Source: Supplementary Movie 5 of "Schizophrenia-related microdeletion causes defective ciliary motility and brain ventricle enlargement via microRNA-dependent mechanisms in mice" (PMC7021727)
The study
The authors ask whether Dgcr8, a microRNA-processing gene within the 22q11 deletion, affects the size of the brain ventricles and the motile cilia of the ependymal cells lining them. They compare mice lacking one copy of Dgcr8 with wild-type littermates, using MRI, flow assays and live imaging of cilia.

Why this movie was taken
It is the wild-type member of a pair; the other movie shows Dgcr8+/- mice. It shows a lateral ventricle (LV) wall whole-mount, dissected from an 8-month-old Dgcr8+/+;Arl13b-eGFP mouse and filmed live. Arl13b-eGFP labels only primary and motile cilia; its fluorescence is shown in grayscale, brighter meaning more signal. Single panel, no treatment stated. The printed scale bar is 50 µm. The printed clock runs from 00:00 s to 06:39 s; its format is not explained, so the real frame interval is uncertain.

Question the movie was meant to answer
How do the labelled cilia on the ventricle wall move over time, and how does the movement of neighbouring cilia compare?

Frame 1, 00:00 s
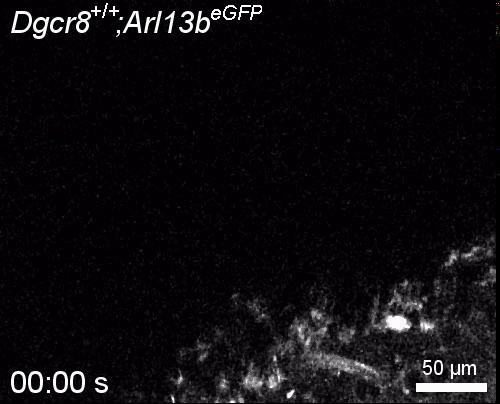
Multiciliated ependymal cells line the wall of the lateral ventricle, each carrying a tuft of motile cilia that projects into the cerebrospinal fluid. In such cilia, axonemal dyneins slide microtubule doublets against one another to bend the shaft. From other work, mature ependymal tufts beat many times per second in a shared direction set by planar polarity, and this moves fluid along the wall. Arl13b, a small GTPase of the ciliary membrane, carries the eGFP, so the signal reports cilia rather than cell bodies. The movie asks how tufts with both Dgcr8 copies move and whether neighbours move alike, as a baseline for the Dgcr8+/- mice.

Here the ventricular surface runs obliquely, with tissue on one side and a dark space, probably the fluid-filled side, on the other. Separate fuzzy patches, roughly 10–25 µm across, stand along this border, as expected for tufts on individual or adjacent cells; single shafts are mostly unresolved, perhaps because they are crowded, out of focus or moving during exposure. The very bright body and the band about 50 µm long are too large to be single cilia and may be dense clusters, debris or autofluorescent tissue such as a vessel. One frame cannot show whether the cilia are beating.

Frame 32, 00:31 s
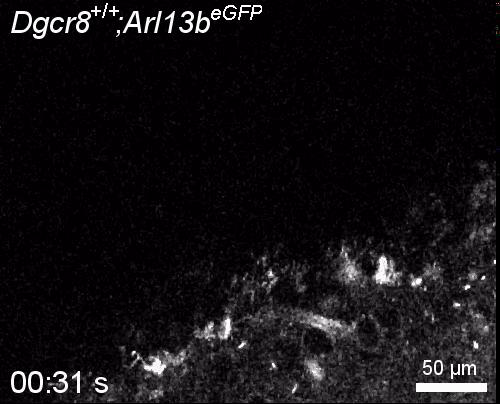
The brightest ependymal tuft on the upper wall swings up and down from the start, as actively bending motile cilia should. Its cilia stand at 1, 11, 17, 21, 25 and 31 s and lie low at 3, 13, 19, 23 and 29 s, over a base that stays put relative to the tissue. A tuft further down the wall also changes, from parallel streaks at 11 s to a looped form at 21 s, while deeper tissue keeps its shape. The whole wall drifts about 47 µm toward the fluid side, probably sample movement, but steady drift would not raise and lower one tuft repeatedly. Each image is shown for two clock counts, and the counts may not be seconds, so no beat frequency in hertz follows.

Short rods of roughly 5 µm beneath the surface keep their shape as they drift, and are probably primary cilia on underlying cells. The 50 µm band also holds its form, favouring a vessel or fibre, whereas the bright body beside the upper tuft becomes diffuse and may be another tuft passing through focus.

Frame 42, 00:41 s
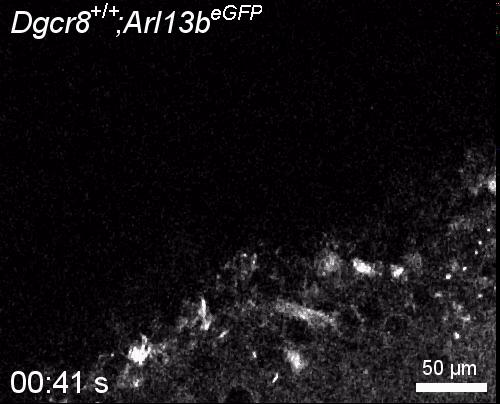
The motile cilia of one ependymal tuft swing steadily between two poses, a clear sign of active beating. The upper tuft stands about 20 µm tall at 31, 35 and 39 s and lies low along the surface at 33, 37 and 41 s, so it reverses with every new image. Its base stays put relative to the tissue, which fits dynein-driven bending of shafts anchored by basal bodies; a one-way focus change would not keep restoring the same poses. Its stillness from 33 to 34 s is only a repeated image, not a pause.

The tuft further down the wall swings less widely here: its bundle is upright at 31, 35 and 39 s, splayed or leaning at 33 and 37 s, and upright again at 41 s. The diffuse patch beside the upper tuft shows no clear pose change. With only about two images per swing, the true beat rate may be faster than the apparent one. The subsurface rods keep their orientation through a further roughly 15 µm of drift, as expected of non-beating primary cilia.

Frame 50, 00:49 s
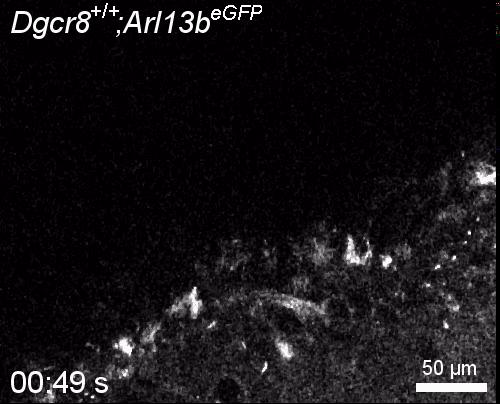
Both main ependymal tufts keep bending, and the upper one briefly breaks its regular alternation. It rises at 43 s, stays mostly low in two successive images at 45 and 47 s with only a thin shaft up, and stands again at 49 s. The tuft further down keeps alternating: upright at 41 s, reduced to a small base at 43–44 s, tall and splayed at 45 s, low at 47–48 s and upright at 49 s.

The missed swing changes their pairing. The two hold opposite poses from 41 to 45 s, then are both low at 47–48 s and both raised at 49 s, when the upper one shows two prongs, either divided shafts of one tuft or cilia of adjacent cells. A slip of this kind fits two tufts beating at slightly different or variable rates rather than being locked together, though one slip may also be an irregular beat.

The subsurface rods hold their orientation through about 10 µm more drift. Slight refocusing probably lengthens the deep band at 49 s, but does not readily explain the tufts' repeated swings.

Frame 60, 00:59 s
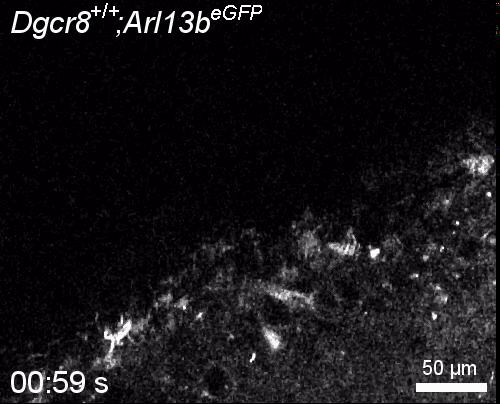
Ependymal tufts along the wall keep beating, and for this stretch two tufts about 115 µm apart share the same pose in every image. The upper tuft and the one further down the wall both stand at 49, 53 and 57 s and lie low at 51, 55 and 59 s. Similar apparent rates with a steady phase offset could produce this over six successive images; their opposite poses at 41 to 45 s argue against a fixed match.

The cilia just beside the upper tuft, only about 27 µm away, follow a slower apparent rhythm: they extend obliquely at 51 s, shrink to a spot at 53 s and extend again at 57 s, three images after the first extension, while the upper tuft repeats every two. The lowest tuft flattens, rises and flattens before opening into a branched bundle at 59 s, perhaps cilia bent at different angles. Subsurface rods mainly drift about 10 µm with the tissue, consistent with non-beating primary cilia.

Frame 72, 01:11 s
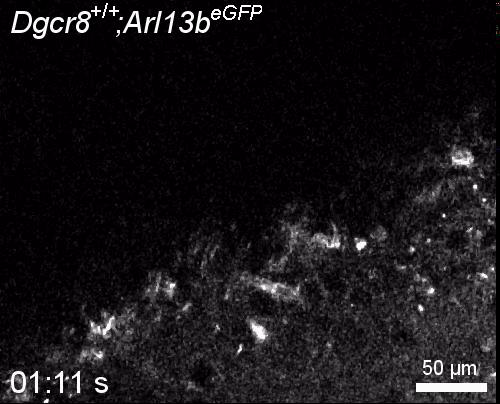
The main bundle of the upper ependymal tuft keeps a steady rhythm while the tuft further down the wall slips out of step with it. The upper bundle lies low at 59, 63, 67 and 71 s and stands at 61, 65 and 69 s. The other tuft is raised at both 61 and 63 s, then faint or low at 65 and 69 s and raised at 67 and 71 s, so the pair goes from matching to opposite poses. Slightly different beat rates would produce such a slip. The upper tuft repeats every two images, close to the sampling limit, so a faster true beat is possible.

A thin shaft beside the upper bundle stays raised at 63 and 71 s while the bundle lies low, and curves next to it at 65 s. Cilia in one patch therefore differ in pose, because they occupy different beat phases or belong to adjacent cells. The neighbouring cilia extend at 61 and 67 s, three images apart, and shrink to a spot at 65 and 71 s, so they do not simply copy the tuft. The lowest tuft passes through branched, compact and looped shapes. Subsurface rods hold their form through roughly 10 µm of drift.

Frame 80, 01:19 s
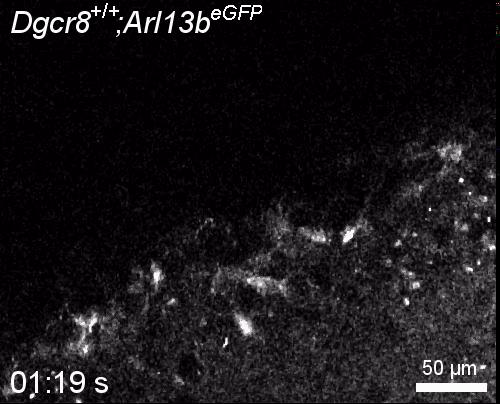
The upper ependymal tuft and the one further down the wall now hold opposite poses in every image, having matched at 49–59 s. The upper bundle stands at 73–74 and 77–78 s and lies low at 75 and 79 s; the other tuft is flat and dim when the upper one stands and upright when it lies low. Their beats are therefore not locked in one fixed relation, and slightly different or variable rates would explain the change.

The cilia right beside the upper tuft extend obliquely at 73–74 and 79 s and shrink to a spot at 75 and 77–78 s, so every pairing of raised and lowered has now occurred. They repeat after three images while the upper tuft repeats after two. A steady phase offset cannot give this, because two tufts with the same regular beat would repeat together however sparsely they are sampled; probably these neighbours beat at different rates. Thin shafts again rise above the lowered bundle at 75 s, supporting mixed poses within a patch. The subsurface rods keep their form through another 10 µm or so of drift.

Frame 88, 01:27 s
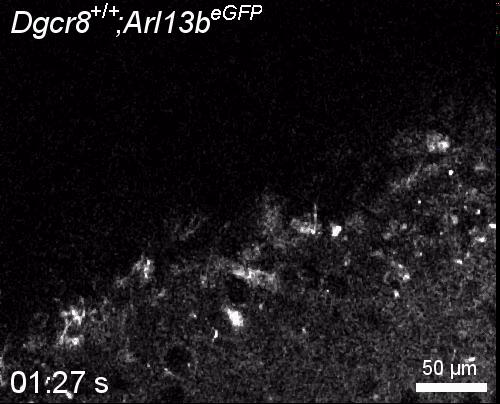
The upper ependymal tuft and the one further down the wall keep beating and hold their opposite poses. The upper bundle stands at 81–82 and 85–86 s and lies low at 79, 83 and 87 s. The lower tuft does the reverse, upright at 79, 83 and 87 s but spread into dim, slanted streaks at 81–82 and 85–86 s. With the previous stretch this makes eight successive images in opposition, so after the slip near 61–63 s their apparent rates are again nearly equal, through fluid coupling, chance or aliasing.

The cilia right beside the upper tuft extend most clearly at 79 and 83 s and only slightly at 85–86 s, and are compact at 81–82 and 87 s. Both poses thus occur with the bundle raised and lowered, again unlike a neighbour beating at the same rate. A thin shaft, roughly 15–20 µm tall, stands over the lowered bundle at 87 s, again showing mixed poses within a patch. The lowest tuft keeps rearranging its branches.

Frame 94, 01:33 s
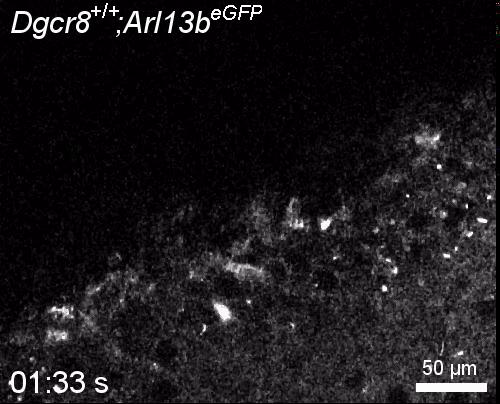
The upper ependymal tuft and the one further down the wall keep beating in opposite poses. The upper bundle stands at 89 and 93 s and lies low at 91 s, while the other tuft is dim and spread at 89 and 93 s but compact and raised at 91 s. That makes eleven successive images in opposition, favouring similar rates with a steady offset, though aliasing remains possible. The cilia beside the upper tuft extend strongly at 89 s but are compact at 91 and 93 s, so they stand neither with the tuft nor against it.

The lowest tuft goes from slanted shafts to a branched form that links its two ends at 91 s, then to two flat patches about 17 µm apart at 93 s. Either cilia of two neighbouring patches overlap as they bend, or one tuft's shafts leave the focal plane between base and tips.

Fine parallel streaks appear beside the deep band at 91 s and blur by 93 s, so motile cilia may stand next to the band, which itself keeps its form.

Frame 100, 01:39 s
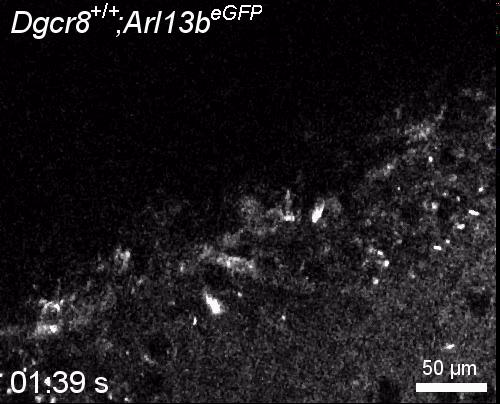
Ependymal tufts along the wall keep beating, but not on one shared rhythm. The tuft down the wall is spread at 93 and 97 s and compact at 95 and 99 s, while the upper tuft is broadly raised at 93 and 97 s but shows mainly thin shafts over a bright base at 95 and 99 s; both repeat every two images. The cilia beside the upper tuft also happen to alternate here, compact at 93 and 97 s and extended at 95 and 99 s, yet their strong extensions at 83, 89 and 95 s are three images apart, so this brief match does not make their rates equal.

The lowest tuft repeats every three images: its shafts link its two ends at 91 s, slant apart at 95 s, form a tall linking bundle at 97 s and separate again by 99 s. A thin shaft rises beside the deep band at 97 s, so motile cilia probably stand there too. Subsurface rods merely drift about 8 µm, which argues against sample motion driving the swings.

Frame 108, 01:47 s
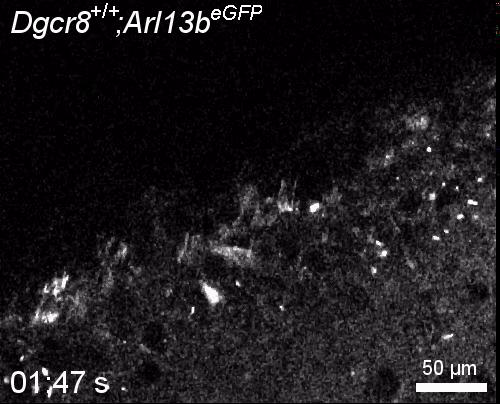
Ependymal tufts keep beating, each on its own apparent rhythm. The tuft down the wall still repeats every two images: it stands as a narrow shaft at 101–102 and 105–106 s and splits into two prongs at 103 and 107 s. The cilia beside the upper tuft instead stay compact at 101–102 and 103 s, extend only at 105–106 s and shrink again by 107 s. The upper tuft goes from low fans to thin raised shafts at 107 s, so the clean opposition between the two main tufts is no longer evident. Neighbouring cells therefore probably beat at somewhat different or variable rates.

In the lowest tuft, slanted shafts join into a bundle at 103 s, three images after the last one, form a loop at 105–106 s and separate by 107 s. Parallel shafts, about 15–20 µm tall, stand beside the deep band at 107 s after being indistinct at 105–106 s, strengthening the case for motile cilia there. The bright wedge-shaped body deep in the tissue keeps its form, so it is not beating.

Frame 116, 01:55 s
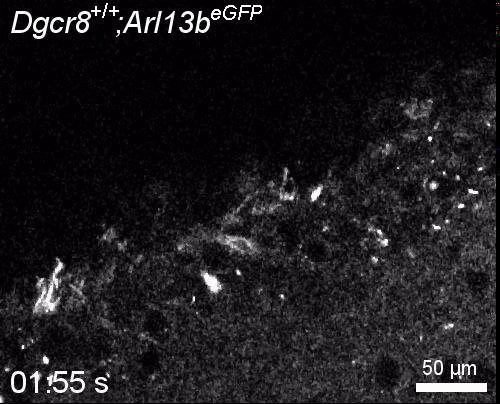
The ependymal tufts keep beating, and the lowest one shows the largest and most regular swings: long shafts link its two ends at 109–110 and 115 s and leave them separate at 107, 111 and 113–114 s. With the bundle at 103 s this repeats every three images, a different apparent rate from the two-image rhythm of the tufts above. The linked bundle is about 35–40 µm tall, longer than ependymal cilia in other work (up to about 20 µm, PMC9315228). Cilia of two patches may overlap, or the shafts may be unusually long, since extra Arl13b-GFP lengthens cilia in zebrafish (PMC4518615). Shafts bending out of the focal plane could open the gap.

The tuft down the wall repeats its narrow pose at 109–110 s and its splayed one at 111 s, is narrow but faint at 113–114 s, then is compact at 115 s. The cilia beside the upper tuft extend clearly at 111 s and partly at 115 s. Such inexact repeats suggest each patch's phase slowly slips against the sampling, though variable beating is possible. The deep wedge-shaped body and the subsurface rods keep their form through about 8 µm of drift, further evidence that they are not beating.

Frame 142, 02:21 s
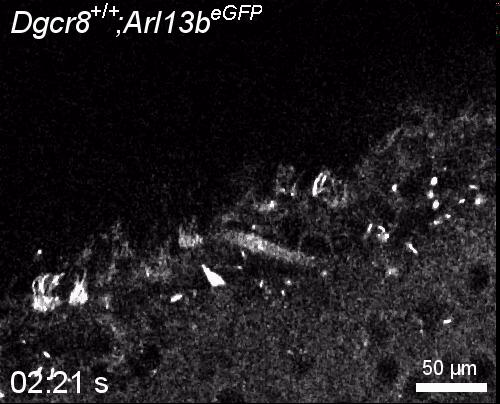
Ependymal cilia keep beating while a new optical level of the wall comes into view. The lowest tuft holds its three-image rhythm: its shafts link base and tips at 115, 121, 127, 133 and 139 s and separate or loop between, for example at 117, 123 and 131 s. At 141 s curved shafts run from its base to its tips, so one tuft whose cilia bend out of the focal plane now looks likelier than two patches. The cilia beside the upper tuft extend at 117, 121, 127, 131 and 137 s and shrink to a spot at 119, 123 and 129 s; by 139–141 s they slant and then arch into a loop. They therefore keep their own pace.

From about 131 s a second tuft sharpens beside the lowest one, leaning at 139 s and standing as a cone of shafts about 23 µm tall at 141 s. New subsurface rods appear and the deep band lengthens from roughly 30 to 70 µm. Such shared, gradual gains point to tissue shifting through focus, not to growing cilia or cells switching on Arl13b-eGFP. The band remains smooth, again favouring a vessel or fibre, while a separate brush of cilia resolves at its surface end.

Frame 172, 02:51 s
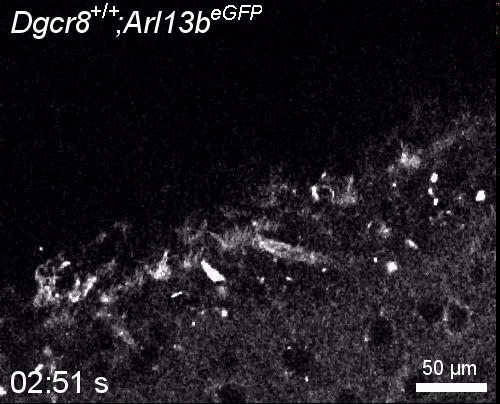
The wall now drifts only about 2 µm, yet the ependymal cilia keep changing pose, which separates active bending from sample motion. The tuft beside the lowest one alternates in nearly every image over a fixed base: it leans up the wall at 143, 147, 151, 155, 159, 163, 167 and 171 s and stands as a cone or compact bundle at 141, 145, 149, 153, 157, 161, 165 and 169 s. So regular a reversal fits a steady beat of shafts anchored by basal bodies, although the true beat may be faster than it looks.

The lowest tuft, about 26 µm away, arches, loops and straightens without a clear two-image repeat, keeping a base and bright tips even when the shafts between fade. This supports cilia leaving the focal plane. The cilia beside the upper tuft are a single curved shaft at 165 s and a low arch at 171 s. These neighbours therefore share neither pose nor an obvious rhythm.

More tufts sharpen along the wall while some subsurface rods disappear, probably through refocusing. The deep band now shows two parallel edges, suggesting a vessel wall.

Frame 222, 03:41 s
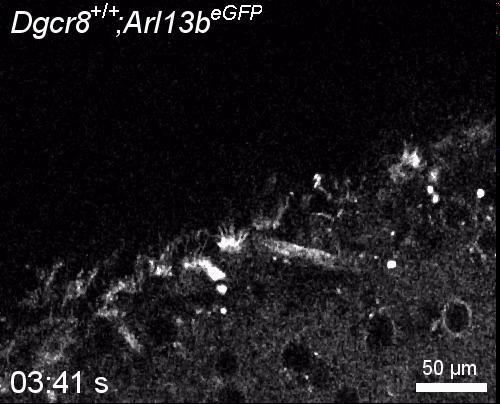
The ependymal cilia keep bending while the tissue stays nearly in place, and two tufts near the bottom of the wall run at different apparent rates. The leaning tuft there still reverses about every image: it leans at 189 and 193 s and stands at 187, 191 and 195 s, growing dim from about 203 s as focus shifts, then tall at 213 s and slanted by 221 s. The next tuft up the wall raises a tall bundle at 181, 187, 195, 209 and 215 s and is low between, roughly every three or four images. The two are thus both tall at 187 s but opposed at 213 s, as expected if their beats are not locked. The cilia beside the upper tuft change from an arch to a compact upright shaft, then to a hook.

From about 213 s, a tuft near the surface end of the deep band sharpens into a brush of splayed shafts, while some subsurface rods fade. A clear rim, about 20 µm across, also appears around a dark profile in the tissue, perhaps a cell body or small vessel. Together these changes suggest refocusing rather than new cilia. The large bright body holds its outline until then, so its extension along the wall is probably another structure entering focus.

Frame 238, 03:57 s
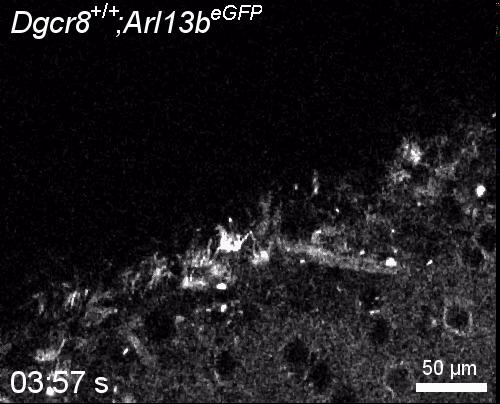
Ependymal cilia keep bending while the tissue hardly drifts, and a slower change of focal level runs underneath. The patch just below the large bright body shows this best: it raises a bright shaft at 223–224 and 229 s, three images apart, and is low or spread between, then becomes slanted and loose through 237 s. The cilia beside the upper tuft pass from a hook through an arch to an upright shaft. Next to the deep band, the brush keeps a fixed base about 20 µm wide while its tips rearrange, as expected of cilia anchored in one cell or a few neighbours. A small patch enters focus beside it from about 233 s, and the bent line between the two at 237 s is probably two overlapping cilia, one from each patch, rather than one kinked cilium.

From about 229 s the large bright body fades steadily into a hollow patch with fine shafts above it, without reversing. With the deep band lengthening to roughly 85 µm, this again suggests refocusing, probably onto cilia near that body. The rimmed profile holds its shape.

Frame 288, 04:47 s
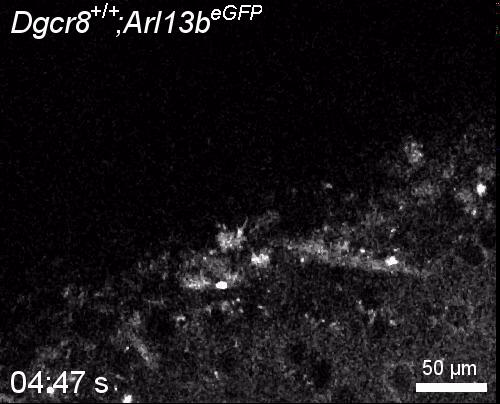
The ependymal cilia beside the deep band keep bending, while cilia farther down the wall gradually drop out of view. A small patch at the band's surface end raises a shaft about 20 µm tall at 245 s, shows short prongs at 261–262 and 279 s and is compact at 287 s, with its base fixed. The neighbouring brush is a narrow cone at 269–270 s, leans at 279 s and ends low with a few splayed shafts. Through the second half of this stretch the brush repeats its shape about every two images, close to the sampling limit, which fits continued regular beating.

The lower tufts fade through this stretch, and the rimmed profile is lost while the deep band lengthens to roughly 100 µm. Compact bright bodies barely shift or dim, so further refocusing is likelier than cilia being lost, though bleaching may contribute. Weaker visible motion there therefore does not show that beating has slowed.

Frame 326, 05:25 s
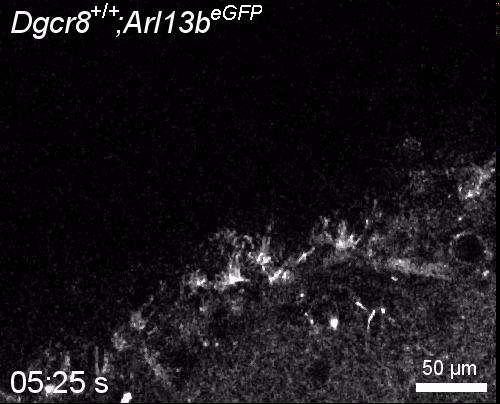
The ependymal cilia keep bending as another level of the wall comes into view. The small patch near the deep band's surface end shows a thin shaft at 299–300 s, is compact at 305–306 s, and raises two shafts at 311–312 s and an irregular bundle by 319 s, all from one base. Between it and the band, a spot at 305 s becomes a short shaft that swings from image to image: upright at 313, 317 and 321 s and hooked over at 315, 319 and 323 s. It beats, then, rather than merely coming into focus. A tuft base sharpens beneath it from about 317 s and by 325 s lines up with it obliquely, so it is probably the outer part of cilia rooted there. The diffuse signal over the deep band resolves into slanted shafts at 319 s and a splayed fan by 325 s.

Subsurface rods, some 8–14 µm long, sharpen from about 305 s and then keep their orientation, as expected of primary cilia; extra Arl13b in reporter mice lengthens primary cilia (PMC7053156). A rimmed profile also returns, and cilia farther down the wall reappear, making bleaching a less likely cause of their fading than focus.

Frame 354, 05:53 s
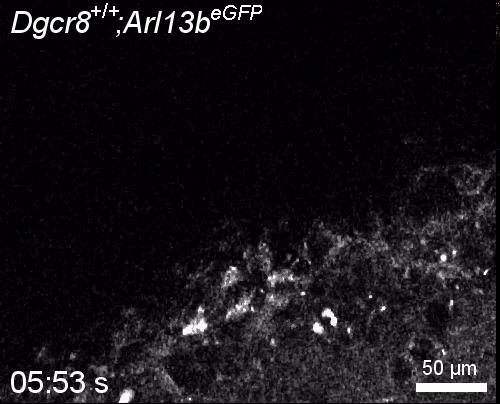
Ependymal cilia keep bending around fixed bases as the focal level shifts again. The clearest tuft, in the middle of the wall, swings between two shapes in successive images: a long strand toward the next patch at 329, 333 and 337 s, and a shorter V or hooked bundle at 331, 335 and 339 s. After that the strand is mostly reduced to an upright distal shaft, as at 341 and 347–348 s. The strand spans about 45 µm, too long for one ordinary ependymal cilium, so cilia of two patches probably line up; the reporter could also have lengthened them. The return to each shape from one base fits a regular beat, with the usual caution that a faster one could look the same.

Between 334 and 339 s a bright patch sharpens lower on the wall, the long subsurface rods and rimmed profile are lost, and compact bodies appear beneath. Such simultaneous changes suggest refocusing. The new patch is pointed at 339 s, leans up the wall at 343–344 s and is compact by 347–348 s, fitting beating cilia. Its neighbours dim by 353 s without clearly stopping.

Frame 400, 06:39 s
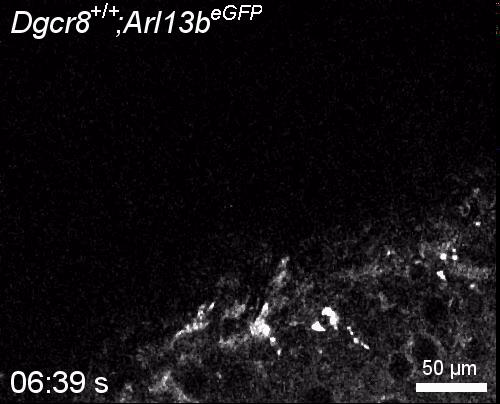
The ependymal cilia keep bending to the end of the movie while refocusing brings a deeper tuft into view, and neighbouring tufts again keep different apparent rhythms. A diffuse spot in the middle of the wall sharpens from about 368 s into a compact base, which bears short prongs at 383–384 s, a long oblique shaft at 391 s and a narrow cone at 399 s, repeating about every four images. The cilia of the patch above it alternate every two images, from a rounded mesh at 361 s to splayed streaks at 375–376 s. The patch lower on the wall goes from pointed to low, looped and slanted, repeating about every three. Bases stay put, as expected of anchored cilia. The longest strand reaches about 50 µm, so it probably includes cilia of both middle patches.

The compact bright bodies keep their form, but a beaded line about 20 µm long appears beside them by 376 s and stays still. It is long for one primary cilium, so it may be several aligned cilia or autofluorescent material.

Overall, these Dgcr8+/+ tufts bend regularly, but neighbours often differ in pose and probably in beat rate. The unknown clock unit and sparse sampling leave the rate in hertz, and any finer coordination, unresolved.

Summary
Multiciliated ependymal cells line the ventricle wall and bend tufts of motile cilia into the cerebrospinal fluid. Other work shows that dynein drives this bending and that a shared beat direction moves fluid along the wall. Here Arl13b-eGFP shows cilia anchored at fixed bases that swing from the first images on, while the wall drifts toward the fluid until about 119 s. The upper tuft rises and falls in every second image from 47 to 97 s. A tuft 115 µm down the wall matches it at 49–59 s, slips at 61–63 s and opposes it at 71–97 s. The cilia only 27 µm from the upper tuft repeat every 2.7 images instead, and the lowest tuft every three until about 139 s. From about 131 s new tufts come into view, probably through refocusing. Drift is then small, yet the tuft beside the lowest one reverses in nearly every image from 141 to 171 s. The focal level shifts repeatedly to the end, and tufts repeating every two, three and about four images lie side by side at 353–399 s. Subsurface rods drift without bending, as expected of non-beating primary cilia.

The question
Largely answered in relative terms. The cilia bend regularly around fixed bases, and neighbouring tufts often repeat at different rates. Tufts with the same regular beat would repeat together however sparsely they were sampled, so these differences probably reflect real differences in beat rate, unless some beats are irregular. Still tissue shows no such rhythm. This argues against one rhythm along the wall, but not against coordination within a tuft or over short domains, or in beat direction. In other work, mouse ventricular cilia fall into several frequency classes (PMC5651853), lateral-ventricle cells coordinate in local domains (PMC11870595, preprint), and zebrafish ciliated tissue is split into frequency patches (PMC9940908).

The true rates remain unknown. Each image is shown for two clock counts and the counter rolls over at 60. If it counts sixtieths of a second, which is a guess, cycles of 2, 2.7, 3 and 4 images would be about 15, 11, 10 and 7.5 beats per second, near the 11.4 Hz reported for mouse lateral ventricle at room temperature (PMC2791093). Straight, sharp shafts in single images also suggest fast acquisition. The two-image rhythm sits at the sampling limit, so aliasing of a faster beat stays possible.

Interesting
The upper tuft and the one down the wall have nearly equal rates, hold opposite poses for at least thirteen images (73–97 s) and change relation by slips (45–47 and 61–63 s). This could mean weak fluid coupling between cells with slightly different rates, or chance. Confidence is low; filming at several hundred frames per second, in normal and more viscous medium, would test it.

Many cilia look long: shafts of 15–23 µm, apparent strands of 35–50 µm, and subsurface rods of 8–14 µm (about 305–325 s). The reporter itself may contribute, because extra Arl13b roughly doubles primary cilia in cultured astrocytes and neurons from reporter mice (PMC7053156) and lengthens cilia in zebrafish, where motile cilia were examined too (PMC4518615). Overlap of cilia is the main alternative for the strands. Confidence is moderate for the rods; staining non-transgenic littermates for acetylated tubulin and basal bodies would tell.

Round dark profiles with rims about 20 µm across, and a band with two parallel edges, lie in the tissue (171–221 s). A reporter confined to cilia should not outline these. They may be small vessels seen by autofluorescence, or, for the rims, cell bodies with some reporter outside the cilium. Confidence is moderate for the band and low for the rims; an injected vessel dye and a GFP-negative littermate would tell.

